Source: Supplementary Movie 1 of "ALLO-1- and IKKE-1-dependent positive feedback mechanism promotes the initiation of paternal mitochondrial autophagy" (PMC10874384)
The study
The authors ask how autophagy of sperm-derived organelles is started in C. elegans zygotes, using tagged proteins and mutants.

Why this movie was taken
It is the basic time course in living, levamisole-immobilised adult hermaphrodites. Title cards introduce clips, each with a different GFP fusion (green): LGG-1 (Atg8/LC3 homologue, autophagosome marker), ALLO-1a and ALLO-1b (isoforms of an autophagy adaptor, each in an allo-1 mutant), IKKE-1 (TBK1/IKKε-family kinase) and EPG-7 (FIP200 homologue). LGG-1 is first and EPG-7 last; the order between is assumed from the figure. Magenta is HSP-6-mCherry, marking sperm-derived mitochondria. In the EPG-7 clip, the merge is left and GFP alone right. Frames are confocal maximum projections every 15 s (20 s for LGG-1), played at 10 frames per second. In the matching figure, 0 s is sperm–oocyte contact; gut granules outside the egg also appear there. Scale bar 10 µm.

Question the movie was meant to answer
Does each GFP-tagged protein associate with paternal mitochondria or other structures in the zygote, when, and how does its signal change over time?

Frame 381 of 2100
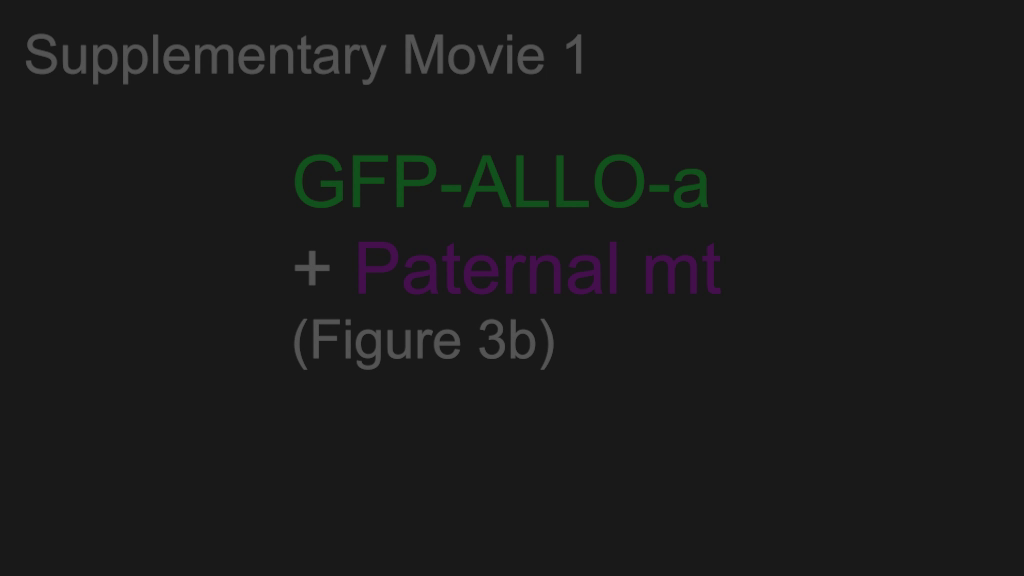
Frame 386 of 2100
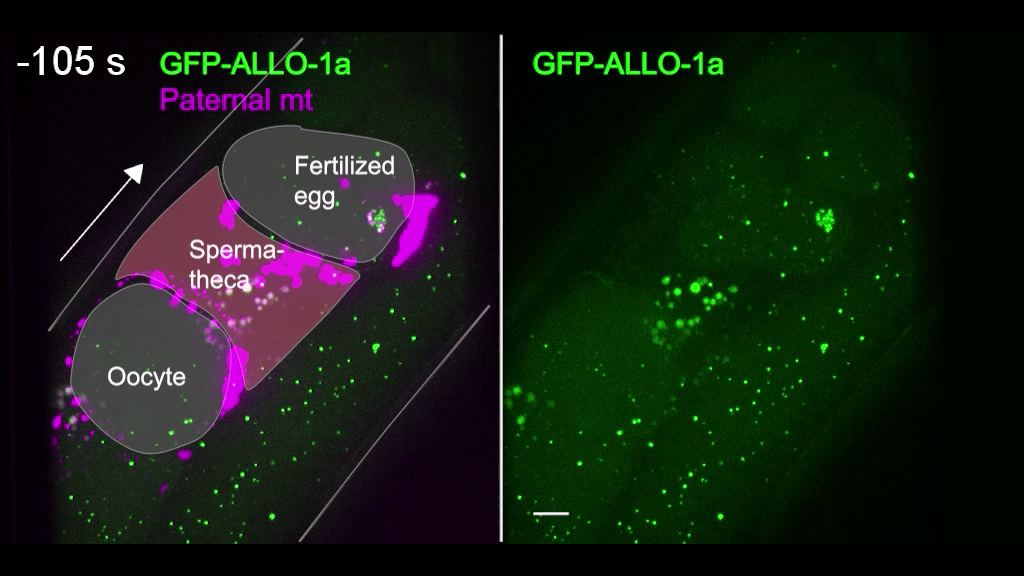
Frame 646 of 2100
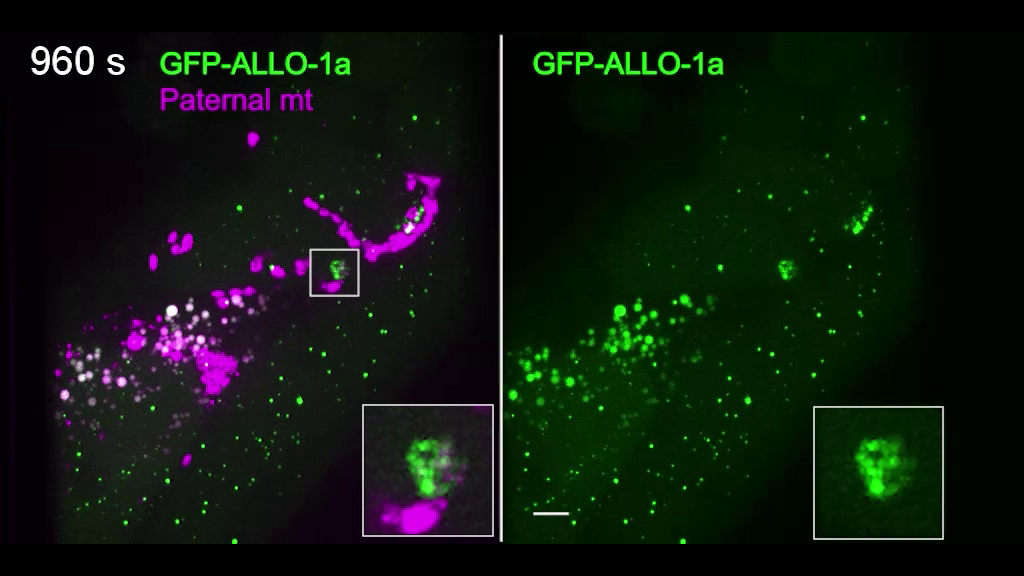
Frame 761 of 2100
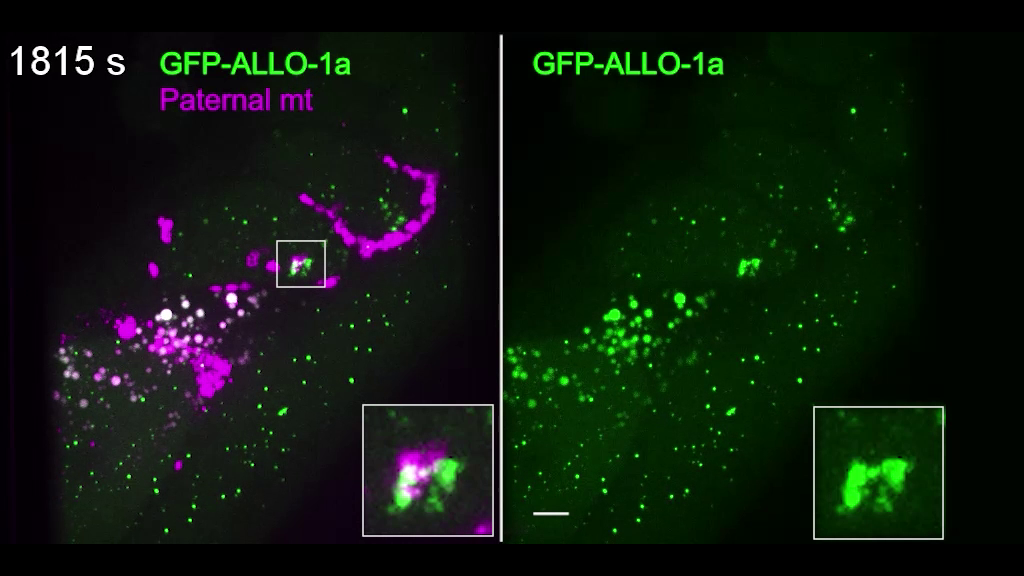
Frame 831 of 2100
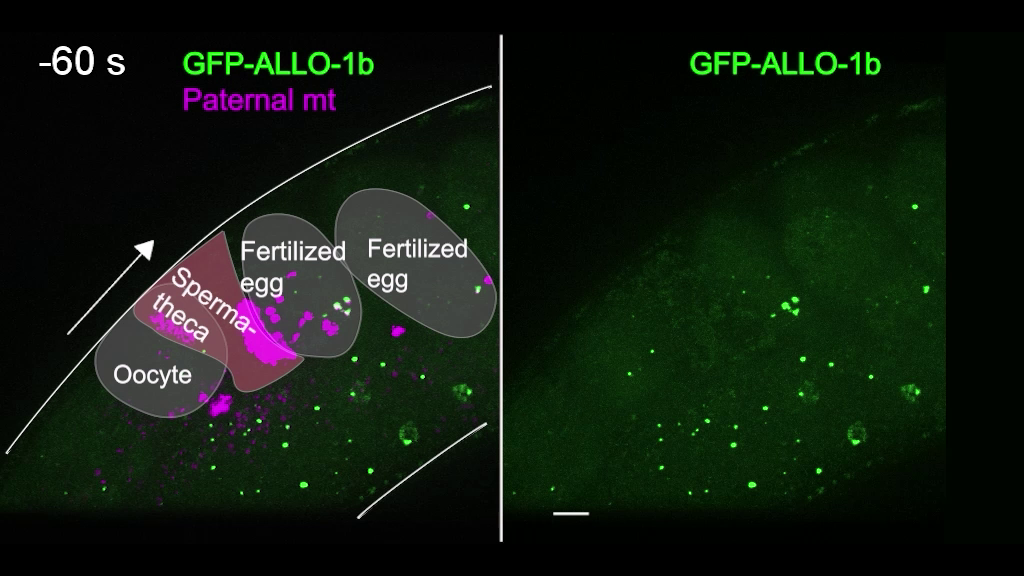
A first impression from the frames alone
A compact HSP-6 body apparently gains ALLO-1a late and breaks into pieces. Frames: at 960-1050 s a compact HSP-6 body without obvious ALLO-1a sits beside the marked cluster. At 1500 s it is still solid, with only faint ALLO-1a at its side. At 1815 s about the same place, judged against neighbouring HSP-6 bodies that barely moved, holds fragmented HSP-6 interleaved with very bright, coarse ALLO-1a. Inference: the original cargo drifted over or under a sperm outside the egg, or a body already inside was marked late. A late second sperm entry would be remarkable, because the eggshell and polyspermy block should have formed by then. Overlap in projection remains the simplest explanation.

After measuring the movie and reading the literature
Marked cargo drifts across a separate sperm body
In this flattened movie, the egg's autophagy-marked sperm mitochondria drift until they line up with a separate, nearly stationary sperm body, so that body only appears to become marked and break up.

The test that would settle this, z-slices with an egg-membrane marker, cannot be run on published projections. What follows concerns one event in one ALLO-1a clip.

The first reader saw a compact HSP-6 body that seemed to gain ALLO-1a late and break up. They named overlap as the simplest explanation, with late marking or a second sperm as alternatives. The overlap is real; the story of one changing body is not supported.

Two bodies were joined. At 960-1050 s the solid body in the box is D, below and left of the cargo. At 1500-1815 s it is C, third in a row of nearly stationary bodies. All four row bodies persist, and D ends unmarked.

The cargo is what moves. From about 600 to 1820 s the ALLO-1a cluster goes from 48 px (13 µm) to within 4 px of C, while C shifts about 8 px along with its neighbours. GFP at C is near zero until the cluster's edge arrives, then follows the cluster's brightness. The final level, about 37,000, lies within the cluster's earlier range.

C does not measurably break: median area 190 then 183 px, one piece before and after, two internal peaks before and after; uninvolved B and D became rougher than C did. Three measurements go the other way or limit this. C's outline became slightly less compact, as did B's and D's. It lost roughly 15-20% of its HSP-6 signal, as did D. And the check on the true cargo, which does loosen, shows the method is only modestly sensitive. The cargo carried its own HSP-6 fragments before reaching C, enough to explain the appearance.

A reversible case exists in Supplementary Movie 2 (ALLO-1b): GFP on one body goes from 31-32 to 186 and back to 34 as a cargo passes. That is one of two clips; the ikke-1 clip shows none. In the ALLO-1a clip the cargo never leaves C, so reversal is not seen, and the cargo nearly vanishes at 1465-1524 s, leaving its identity dependent on position.

A second sperm is very unlikely: recorded second entries in mutants came within 12 s or at 198-238.5 s, not about 25 minutes later. That C lies outside the egg is inferred.

The source paper says movement sometimes misaligned GFP and mitochondria in these movies; another paper flags outside sperm overlapping embryos by projection. What remains is a caution: magenta in Fig. 3b at 1860 s probably includes C, so that panel should not be used to compare ALLO-1a with paternal mitochondria.

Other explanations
(1) Late second sperm entry (<1%). Needs a membrane or chromatin marker: untested. Against: C does not move inward or disperse; recorded second entries in block mutants were within 12 s (6 recorded) or at 198-238.5 s (4 recorded), not about 1500 s. These are other genotypes, so they make it unlikely rather than impossible.

(2) C already inside the egg and marked late (about 2%). Needs z-slices: untested. Against: GFP arrives with the cargo, and C stays in a row of unmarked bodies.

(3) Cargo lost in the dim gap and a different ALLO-1a structure appearing at C (about 4%). Partly open: GFP fell to about 10% and small puncta spread nearby. Position stayed continuous (19 to 2 px from C, ~1435-1524 s). If that structure is at another depth, this too is overlap.

(4) Bleed-through or colour mixing: does not explain the structure in the GFP-only panel; saturation and video colour compression may add to the interleaved look.

(5) Real late ALLO-1a growth on the cargo itself: compatible with overlap and with the paper's claim; the earlier dips and recovery mean depth change is an alternative. Not resolvable.

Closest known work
PMC11288632 (passages opened) is nearest: a figure legend marks mitochondrial fluorescence from sperm outside the embryo overlapping it because of maximum-intensity projection, and the text describes the paternal cloud moving long distances with streaming. Same: artefact and motion. Differs: no ALLO-1a time course. Left as new: only that it affects this clip and probably one panel of Fig. 3b.

PMC10817901 (passages opened): timing of real second sperm entry with sperm HSP-6::mCherry; does not match.

PMC10874384 (source, opened). PMC5603424 and PMC13276154 seen as search openings only.

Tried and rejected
First panel-offset search (480-560 px) was wrong, so a check GFP values were discarded; refitted to 448 px in a check (correlation 0.88). GFP-masked template correlation was too noisy; replaced by shape counts against uninvolved bodies and the true cargo, whose positive control is only modest. The older egg's overlap was dropped as a control because its HSP-6 bodies may be its own. Movie 3 not opened: described as a 3D super-resolution reconstruction, not a time course.

